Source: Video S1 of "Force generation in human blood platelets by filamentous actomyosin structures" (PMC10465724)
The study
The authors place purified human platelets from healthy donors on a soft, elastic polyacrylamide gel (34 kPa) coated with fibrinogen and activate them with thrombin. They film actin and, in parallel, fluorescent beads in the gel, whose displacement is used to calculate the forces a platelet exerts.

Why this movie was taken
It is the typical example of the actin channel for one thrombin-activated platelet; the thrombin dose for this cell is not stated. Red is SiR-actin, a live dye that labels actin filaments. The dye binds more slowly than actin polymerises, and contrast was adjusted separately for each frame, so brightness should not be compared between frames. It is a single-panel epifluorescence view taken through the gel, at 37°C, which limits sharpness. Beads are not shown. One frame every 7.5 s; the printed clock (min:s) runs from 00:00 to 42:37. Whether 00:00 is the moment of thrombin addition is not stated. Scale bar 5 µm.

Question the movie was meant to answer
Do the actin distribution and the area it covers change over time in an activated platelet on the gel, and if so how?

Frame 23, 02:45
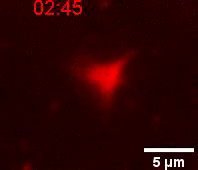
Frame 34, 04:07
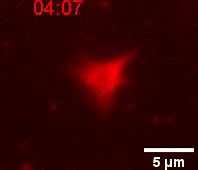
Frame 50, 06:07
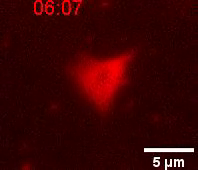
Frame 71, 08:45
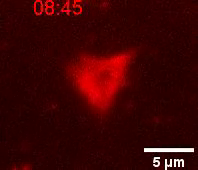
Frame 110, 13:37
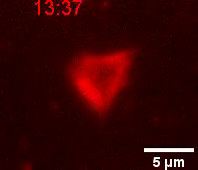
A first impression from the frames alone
The densest actin flips to the opposite side of the platelet within about six minutes. Seen: until about 06:07 the strongest SiR-actin lies at the filopodium base. From about 07:30 a band on the opposite, late-filled edge catches up, and by 12:07 it is a dense bar that stays strongest to the end. Both sites lie in the same frame, so per-frame rescaling cannot create the reversal. Inference: the first dense site does not seed the main bundle. By eye the fan and third arm are the most closely spaced pair (roughly 100°, against about 120–140° for the other pairs), so that sector may web over fastest and give myosin the most filaments to bundle. The companion traction movie, not shown here, gives the strongest pull at the two corners this bar spans. Cell thickness could contribute.

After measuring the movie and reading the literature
Platelet's brightest actin switches sides as cables form
In the one spreading human platelet filmed, the brightest actin starts beside the first protrusion and by about nine minutes lies on the opposite edge, the edge that a simple force model marks as the hardest-pulling side from roughly five minutes on; which comes first, and why, is not settled.

A platelet landing on fibrinogen changes from a round body with thin arms into a flat triangle edged by actin cables. The reader noticed that the side richest in actin early is not the side that ends with the thickest cable. In the one platelet filmed, that is correct. The lower-left edge has 0.38 of the filopodium-base signal at 04:07, equals it at about 08:45, reaches 1.29 at 12:07 and 1.8 at the end. Twelve of twelve region choices agree on the flip, with crossings between frames 54 and 89. Saturation, drift and refocusing do not explain it.

Two refinements. The earliest maximum is the round body itself, so flattening contributes; no height was measured. And the bar gains about 3.6-fold against background while the base loses about 17%, which favours actin being added at the bar, though the authors report rising background from free dye.

What is untested comes first for the cause: no second cell, height, myosin or inhibitor data exist here. The reader's idea that the closest arms web over fastest is not established; the angle order depends on the chosen centre.

Force gives a partial link. The supplied force movie is the same cell, and the paper's Fig. 5B shows the two bar-end corners overtaking the filopodium corner at about 5 min. Splitting those published forces, read by eye, into edge tensions makes the bar edge weakest at 2 min, level with the top at 5 and strongest from 7. A bead reconstruction of my own gives the same late order but failed early and still put the right edge first at 6 min. A central Y fits the forces equally well. Tension comes before actin in 82% of perturbed comparisons, with a lag interval that includes zero, and slow dye binding could create such a lag. At 2-3 min the brightest edge is not the most tensed one.

The paper shows the images (Fig. 1B) and the force curves (Fig. 5) but does not mention the flip. It already reports, in 104 platelets, that force hotspots settle in place before actin shape, and suggests that force grows with stress fibres. Movement of actin from a rich centre into edge bundles was described in SiR-actin platelets (PMC5882949). What is left as new is small: a clear side switch in one cell, and the testable question of whether early edge tension predicts the thickest final bundle across many platelets.

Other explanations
Cell thickness (25%): widefield brightness mixes filament amount and height; the early maximum begins on the round body, so flattening must contribute. Against it alone: the maximum sits at the filopodium base before flipping. No height data; not excluded. | Slow SiR-actin binding (10% as main cause): newer actin under-labelled early would delay the flip; hard to explain the lasting 1.8-fold ratio without more filaments there. | Arm-spacing rule of the first reader (10% as cause): left-bottom gap smallest from the initial body (93 against 126 and 141 degrees, frame 10), usually smallest from (104,76), but from the later centre it is not smallest in early frames (129-159 degrees in frames 10-15) and all are about equal by frames 34-50. One cell cannot test it, and an edge described as filling late sits badly with filling fastest. | Contrast scaling, saturation, drift or refocus (<5% together): same-frame comparison; a monotonic display change cannot reverse the pixel rank.

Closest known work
Nearest: PMC10465724 (source, opened): same cell; images the flip, plots the force reordering, and states that force hotspots settle before actin shape. Left as new: the within-cell side switch, its timing, and the edge-by-edge comparison, in 1 cell. PMC5882949 (opened by keyword): human platelets on fibrinogen with SiR-actin; filaments move outward from an actin-rich centre and bundle in 3-5 min into strong bundles lining a central void; triangular adhesion pattern in 19%. Same centre-to-edge bundling; in the passages read, no first-bright against final-strongest side. PMC4458878 (opened by keyword): short-lived early actin nodules in mouse platelets, small puncta rather than a side switch. PMC4714978 (abstract only): arcs fuse into thick bundles that pull on end adhesions in non-muscle cells.

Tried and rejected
Claim that tension clearly leads actin: downgraded, 82% of perturbed comparisons and the interval includes zero. Claim that no actin leaves the base: dropped; base/background falls about 17% and background itself may rise with free dye. Smallest-arm-angle rule: depends on the centre. Bead reconstruction before about 7 min: failed, not used for timing. Saturation, drift, focus: excluded in sampled frames.

